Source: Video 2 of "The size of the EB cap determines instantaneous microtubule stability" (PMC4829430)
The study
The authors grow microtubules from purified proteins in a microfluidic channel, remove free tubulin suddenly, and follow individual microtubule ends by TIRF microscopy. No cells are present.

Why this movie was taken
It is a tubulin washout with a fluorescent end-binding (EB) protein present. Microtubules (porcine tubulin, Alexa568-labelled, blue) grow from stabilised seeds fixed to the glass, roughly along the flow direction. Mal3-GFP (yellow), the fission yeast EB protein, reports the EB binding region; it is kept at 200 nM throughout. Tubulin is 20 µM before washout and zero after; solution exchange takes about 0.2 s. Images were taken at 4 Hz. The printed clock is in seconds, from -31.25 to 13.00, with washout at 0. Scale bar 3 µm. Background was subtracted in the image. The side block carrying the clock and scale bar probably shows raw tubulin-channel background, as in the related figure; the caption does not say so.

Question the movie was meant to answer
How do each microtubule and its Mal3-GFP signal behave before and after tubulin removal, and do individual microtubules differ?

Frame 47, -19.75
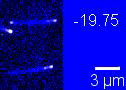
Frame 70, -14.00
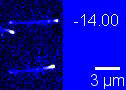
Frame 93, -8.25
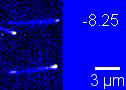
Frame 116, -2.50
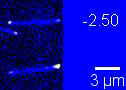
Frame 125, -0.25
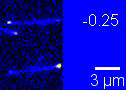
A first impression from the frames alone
A second Mal3 spot is born inside the lattice, moves outward and merges with the end spot. Seen: near -13.5 s an inner Mal3 spot appears about 0.5 µm inside the outermost one, outshines it at -12.50, moves outward by about 0.25 µm in roughly 2.5 s and merges. The outermost lattice does not move. That drift, about 0.1 µm/s, exceeds the average growth of any end here. A single cap cannot do this. Inference: lagging protofilaments may be filling in an incomplete, tapered minus end, using an existing template. A second microtubule growing along the first is the main alternative; a drifting Mal3 cluster is less likely.

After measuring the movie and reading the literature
A second Mal3 spot near a minus end
Once, at the slow end of one of two microtubules, a second spot of the end-binding protein Mal3 lit up about half a micrometre behind the tip and its brightness shifted toward the tip; it may be a 'catching-up' growth front like those known at fast ends, but neighbouring fixed sites lighting up in turn fit the images slightly better.

A growing microtubule normally carries one EB-rich cap at each end. At one of the two minus ends in this movie, once, there are briefly two spots. The test that matters most came out slightly against the first reader's account: three fixed sites that brighten in turn describe the event better than one spot moving at constant speed (BIC 1847 v 1866). The same test chooses motion for a rear spot at this microtubule's plus end and for its growing plus tip, so it is able to see movement.

What is seen is still real. Mal3 marks the lower minus tip from about -18 s. At -13.5 s a second spot appears 0.55 µm inside, close to the seed. It soon outshines the tip threefold, and its peak shifts outward 0.27 µm in 3.5 s. Other ends do not change with it. Fusion is incomplete: a dim bridge is left and fades over about five seconds. The shift, 0.056 to 0.082 µm/s, is quick for a minus end but similar to this microtubule's plus end at that moment.

Two readings remain close. In the first, at about 40%, a few lagging strands regrew toward the tip. Plus ends are known to do this: a tip slows, a rear comet catches up and growth resumes. One plus-end episode here, on the same microtubule, looks just like that. In the second, at about 35%, Mal3 bound a row of fixed sites near the seed junction, one after another. The fits favour this slightly, and 4 of the 5 rear spots detected at plus ends stayed put or did not move forward.

The tubulin channel narrows both. The wall near the tip was already as bright as the plus-side lattice, unlike the depleted tips published with CLASP. A lasting second microtubule should have doubled the signal; it changed by about 10% or less. During the event the channel is unreliable beside bright Mal3. The cause is therefore untested.

The authors tracked plus ends and averaged aligned profiles, so rare rear spots would not appear; the figures of Mal3 experiments that I opened do not report one. The other movie has no Mal3.

This is one event in a compressed, contrast-set movie. Unsaturated two-channel originals, with many minus ends imaged at a faster rate, would separate a moving front from fixed sites.

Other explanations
1. Mal3 lighting up neighbouring fixed sites in turn (seed junction, defect, local repair): about 35%. For: three fixed sites at 10.4, 12.8, 14.7 fit best (BIC 1847 v 1866); birth 1-2 px from the drop to seed-level tubulin (~17, blurred by 8-16 px chroma blocks); rapid fading at birth site; 4 of 5 other rear-spot episodes are stationary; EB1 is enriched at seed transition points. Against: smooth drift, the inner edge also moves, and an orderly inside-to-outside sequence is needed.
2. Second microtubule growing along the first: about 12%. For: birth near the seed edge, cap-like brightness. Against: a lasting one should double tubulin; in mostly unsaturated shoulder rows 95±5 (frames 61-71), 90±3 (91-104), 104±5 (105-124), ratios 0.95-1.10, while the seed is resolved at about 0.65 of the extension; one loss ramp after washout; the spot is on the axis. A short, soon-lost one is not excluded.
3. Drifting Mal3 cluster or fragment: about 8%. Against: it appears in place, moves away from the plus ends and leaves a bridge.
4. Focus, flicker, compression, splicing: about 5%. No common change in the other ends at frames 72-86; there is common dimming near frames 38-41, not here.

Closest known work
Nearest: PMC6035287 (CLASP, Dev Cell 2018; opened). A rear EB3 comet appears behind a slowed tip, moves faster and restores it ('tip repair'), occasionally with EB3 alone, more often with CLASP2 or eribulin; explained by lagging protofilaments. Same: two spots, stalled tip, outward rear signal. Differs: the restored end is called the plus end, distances reach 3-4 µm, and tubulin between the comets is clearly reduced, which is not the case here. It credits Doodhi et al. 2016, not found in the open index. What is left as new: a possible case at a minus end, with Mal3 and no drug or CLASP.
PMC8713758 (PNAS 2021; opened): split, catching-up comets with stabilising drugs, at the plus end in the passages read.
PMC6742484 (eLife 2019; opened by keyword): EB1 enriched at ends and GMPCPP transition points; supports rival 1.
PMC10940162 (CAMSAP and γ-TuRC; not opened, abstract only): minus-end dynamics, no split comet in the abstract.

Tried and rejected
One fixed inner site: rejected (BIC 2048 v 1866 moving). Three fixed sites: not rejected, preferred (1847), although the same test prefers motion at two plus-end controls. An earlier comparison with preset positions is superseded. Full second-microtubule step: not seen. Tubulin gain as evidence of wall completion: unreliable (88±5 to 104±5 from frames 26-49 to 105-124, but the end also grew, blue saturates in up to 81% of pixels in the brightest row, and chroma blocks blur edges). Upper minus end as a repeat: its single spot drifts out at 0.37±0.07 px/s but has no second spot, so it does not count. Final blunt seed edges at x=16 and 31 coincide with compression blocks, so the seed edge is uncertain by about 2 px.

